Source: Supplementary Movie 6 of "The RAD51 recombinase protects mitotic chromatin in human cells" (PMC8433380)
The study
The authors use synchronised human cell lines, drugs and RAD51 mutants to ask whether RAD51, a DNA repair protein, has a role in mitosis when DNA replication may be incomplete, and whether this bears on mitotic progression.

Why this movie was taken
It is one of a set of live recordings used to time mitosis, from nuclear envelope breakdown to anaphase onset, under different drugs. U2OS cells carry mCherry-tagged histone H2B (chromatin, red) and GFP-tagged lamin B1 (nuclear envelope, green). They were synchronised by double thymidine block, released into S phase without aphidicolin (no added replication stress), held at G2/M for 12 h with the CDK1 inhibitor RO3306, then released into mitosis with 20 µM B02, a RAD51 inhibitor. Single panel, confocal; 13 frames, 5 min apart, printed clock 0 to 60 min. Scale bar 5 µm. Other cells are partly in view.

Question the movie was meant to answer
How does a cell without added replication stress go through mitosis when RAD51 is inhibited from mitotic release, and how long does it take from nuclear envelope breakdown to anaphase onset?

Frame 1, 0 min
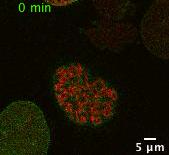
This U2OS cell has just been freed from its G2 block and is at the prophase–prometaphase boundary. With RO3306 gone, CDK1–cyclin B can act: condensins compact the chromatin, and phosphorylation disassembles the lamina so that spindle microtubules can reach the kinetochores. Normally, unattached kinetochores then sustain the spindle assembly checkpoint until every chromosome is attached, after which APC/C triggers cohesin cleavage and anaphase. RAD51 protects and repairs stalled forks, and under-replicated DNA can persist into mitosis even without aphidicolin. B02, present from release, therefore asks whether losing RAD51 activity at this late stage changes mitotic timing or segregation.

The H2B signal is already resolved into separate clumps and short threads, many lying at the nuclear periphery, as expected of prophase chromosomes still near the envelope. Lamin B1 makes no crisp, continuous rim, so the lamina is probably coming apart; yet its weak, patchy signal is still confined to the nuclear outline, with the cytoplasm at background level, so breakdown is not complete. A neighbouring nucleus, with a smooth lamin outline and diffuse H2B, is still in interphase. The notch in one side of the dividing nucleus could be where a centrosome and its microtubules press on the envelope, but neither is labelled. B02's effect cannot be judged yet.

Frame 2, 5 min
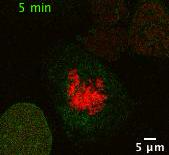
Envelope breakdown is now complete and the cell is in prometaphase. Lamin B1 no longer hugs the chromatin but forms a faint haze through the cytoplasm, as expected once CDK1 phosphorylation depolymerises the lamina. Having been confined to the nucleus at 0 min, it must have dispersed within these 5 min, so 0 min is a good approximate start for timing.

Meanwhile the chromosomes have drawn in from a field about 29 × 20 µm to a dense, irregular mass about 20 × 15 µm. In other U2OS work this early gathering is largely independent of microtubules and comes from an actomyosin network contracting on the envelope remnants (PMC6634967), so that is the likeliest driver here; dynein and kinetochore–microtubule capture may add to it. H2B is much brighter, reflecting tighter packing and perhaps a focus shift as the cell rounds.

Two chromosome groups still project on the previously notched side, flanking a chromatin-poor hollow, perhaps occupied by a spindle pole. With no plate yet, the checkpoint is presumably active. B02 has not prevented breakdown or early gathering, but says nothing yet about anaphase timing.

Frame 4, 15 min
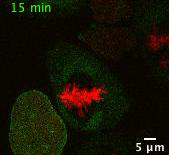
The cell is congressing its chromosomes: at 10 min the H2B mass had already flattened into a bar with one arm still projecting and a few separate chromosomes in the hollow beside it. By 15 min these have gone from the hollow and a ragged plate about 20 µm long spans the cell. They probably joined the plate through kinetochore motors such as CENP-E and biorientation, though some may lie out of focus. Chromosome arms bristle from both faces and one clump still protrudes opposite the hollow, so this is late prometaphase, not a tight metaphase plate. Sister sets have not separated.

Lamin B1 is now depleted on both faces of the plate, most widely in the former hollow. Its farnesyl anchor probably keeps it on membranes, which the spindle excludes; this strengthens the earlier guess of a spindle pole there.

Ten to fifteen minutes after breakdown, B02 has not blocked spindle-driven alignment. A neighbour at the field's edge, whose chromatin was still condensing inside its nucleus at 5 min, had also broken down by 10 min, as expected from synchronous release.

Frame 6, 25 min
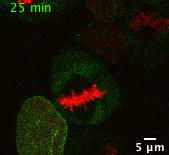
The cell has moved from late prometaphase to metaphase, with bioriented sisters presumably now under tension. The clump that protruded at 15 min is gone from beside the plate by 20 min, and the chromatin band, bristling arms included, narrows from about 10 to 7 µm while staying about 20 µm long; nearly all of this tightening happens by 20 min. Kinetochore microtubules probably centre the chromosomes while arms are drawn in. A few short projections and one faint patch beside the plate remain at 25 min; these could be arms or an oscillating or late-aligning chromosome.

Lamin B1 stays depleted on both faces of the plate, consistent with two opposing half-spindles. The plate has tilted modestly, by about 13°, probably as the spindle turns, while the cell outline has become rounder.

No sister separation is visible, so this cell has spent more than 20 min in mitosis since its envelope broke down. Even one poorly attached kinetochore can hold the checkpoint, and APC/C needs minutes to act once it is satisfied. The vehicle-treated cell from the same study also holds a single plate at 25 min, so no B02-dependent delay can be inferred yet.

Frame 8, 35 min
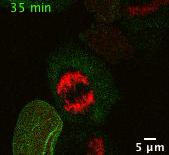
The cell has entered anaphase. At 30 min the sisters still share one compact plate, slightly shorter and with one projecting arm; by 35 min two H2B masses lie about 10 µm apart, centre to centre. The checkpoint was therefore presumably satisfied, and APC/C probably degraded securin and cyclin B, letting separase cut cohesin. Anaphase onset falls 30–35 min after clock 0, or 25–35 min after breakdown, since lamin B1 dispersed between 0 and 5 min. The vehicle-treated cell from the same study has widely separated sets by 35 min too, having shown a single plate at 25 min, so this cell gives no clear sign that B02 delays mitosis.

Separation this wide within 5 min suggests that kinetochore fibres shorten while the spindle elongates. Each mass bows toward its pole, with its ends trailing. Faint H2B threads lie between the sets: they may be trailing arms or lagging or bridging chromatin from unresolved DNA, but one confocal plane cannot distinguish these, and H2B would miss histone-poor ultrafine bridges.

Lamin B1 remains diffuse, with no rim around either set, so envelope reassembly is not yet visible.

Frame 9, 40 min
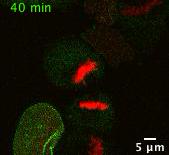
The cell is now in late anaphase: the two sister sets have moved from about 10 to 15 µm apart, averaging roughly 1 µm/min. With kinetochore fibres probably already shortened, much of this later travel may be anaphase B, in which antiparallel midzone microtubules slide apart and cortical dynein pulls the poles. Each set has compacted into a smooth bar about 12 µm long and 3.5–5 µm thick, as expected when trailing arms are drawn in; in other cells, Ki-67 helps cluster the chromosomes at mitotic exit (PMC8786303). The sets were parallel at 35 min but now lie about 50° to each other, so they have swung in opposite senses.

Most H2B threads seen between the sets at 35 min are gone, so they were probably trailing arms. One faint tag remains beside the upper set, but no chromatin bridge spans the gap in this plane.

The lamin B1 haze has split into two lobes with little signal between them, suggesting that the cleavage furrow is ingressing, though midzone exclusion of membranes also contributes. Lamin B1 has begun to gather faintly at one end of each set, but neither has a continuous rim. Under B02, this cell's mitotic exit is proceeding without obvious stalling.

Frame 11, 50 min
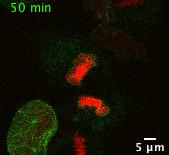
The cell has moved from late anaphase into telophase, and its daughters are rebuilding nuclear envelopes. Chromosome travel has almost ended: the H2B masses stay about 14–15 µm apart at 45 min and reach only about 16 µm by 50 min.

Lamin B1, only faint at one end of each set at 40 min, is plain at the outer ends by 45 min and forms a patchy fringe by 50 min as the cytoplasmic haze fades. Falling CDK1 activity and phosphatases such as PP1 and PP2A probably let membranes bind chromatin and lamins repolymerise. In other human cells, B-type lamin and its membrane partner LBR collect on these peripheral "non-core" regions (PMC11926407), away from the dense spindle microtubules at the core.

Both sets broaden, with softer H2B at their margins, suggesting early decondensation. One end of the lower set now curls strongly poleward and carries the brightest lamin, perhaps wrapping the centrosome region; the upper set has lost its anaphase bow and is nearly straight.

The faint tag is gone and no H2B bridge or micronucleus is visible in this plane, so B02 has not visibly blocked mitotic exit here.

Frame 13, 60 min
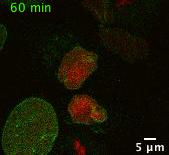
The daughters are completing telophase by rebuilding lamina-bounded nuclei. Lamin B1 now outlines most of each nucleus, though the rim remains thinner and patchier than in the interphase neighbour. Each bar has swollen into a nucleus, the upper about 18 × 13 µm, while H2B has dimmed and spread. Resumed nuclear import and loss of condensin activity probably drive this growth and decondensation, although a focus shift could contribute to dimming.

In the lower daughter, the poleward hollow fills between 55 and 60 min, but one end remains a lobe of about 5 µm, with lamin along its edge and at its neck. It descends from the curled end that gained lamin early, so envelope probably sealed around a bent chromosome mass. A daughter of the vehicle-treated cell in the same study is also deeply bent at 60 min, so a B02-related segregation fault is not established.

No H2B bridge or detached micronucleus is visible in this plane. Anaphase onset remains 30–35 min after clock 0, close to the single vehicle-treated cell: B02 caused no evident arrest here, but judging a small delay needs many matched cells.

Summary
Release from RO3306 lets CDK1–cyclin B drive chromosome condensation and lamina disassembly. Spindle attachment should then satisfy the checkpoint, allowing APC/C to trigger sister separation, and CDK1 loss lets nuclei reform. Only H2B and lamin B1 are visible, so these regulators are inferred.

At 0 min, this cell had condensed chromosomes and patchy lamin B1 without a crisp rim, still confined to the nucleus. By 5 min, lamin B1 had dispersed and chromosomes had gathered. A bar was forming at 10 min, became a ragged plate by 15 min and tightened by 20–25 min. Sisters were still together at 30 min but about 10 µm apart at 35 min, reaching about 15 µm at 40 min. Lamin B1 gathered faintly at one end of each set by 40 min and plainly at the outer ends by 45 min, formed a patchy fringe by 50 min and outlined most of both swelling nuclei by 60 min. Despite B02, the cell completed alignment, separation and much of nuclear rebuilding, leaving one daughter nucleus lobed.

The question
With RAD51 inhibited from release, this cell aligned and separated its chromosomes in one plate, reaching anaphase 30–35 min after clock 0. The movie answers clearly for this cell: 0 and 5 min bracket lamin dispersal, and 30 and 35 min bracket anaphase onset, so breakdown to anaphase took 25–35 min.

The study's vehicle-treated cell looks alike: one plate at 25 min and separate sets by 35 min. By contrast, its B02 cell with earlier aphidicolin still held a plate at 150 min and later formed a chromatin bridge. So B02 alone caused no arrest here, but one cell per condition cannot exclude a modest delay, and RAD51 inhibition is not verified. A neighbour at this field's edge broke down between 5 and 10 min and still showed one bar about 17 µm long at 40 min, but is too cropped to time.

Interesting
1. The lower daughter's nucleus is lobed at 60 min, with lamin B1 at the lobe's neck. Envelope probably sealed around a bent chromosome mass; missegregated chromatin is possible. One vehicle daughter is also strongly bent, so B02 need not be involved. The lobe is clear, its cause uncertain. Z-stacks with centromere and 53BP1 markers, followed into G1 with and without B02, would help.

2. The sister sets are parallel at 35 min but about 50° to each other at 40 min, tilted about 30° and 20° in opposite senses from the perpendicular to the division axis. Uneven cortical pulling or crowding might bend the spindle. The tilt is clear in this plane, the mechanism a guess. Tubulin imaging in 3D, in crowded and isolated cells, would test it.

3. The interphase neighbour's nucleus gains a lamin-lined fold by 25 min, conspicuous until about 50 min; at 60 min its outline is nearly smooth, with a short lamin line left. Nearby mitotic rounding or its own cytoskeleton could deform it reversibly. I am fairly sure of the fold, though focus may exaggerate its disappearance. Z-stacks with actin and microtubule markers, plus myosin inhibition, could distinguish these.

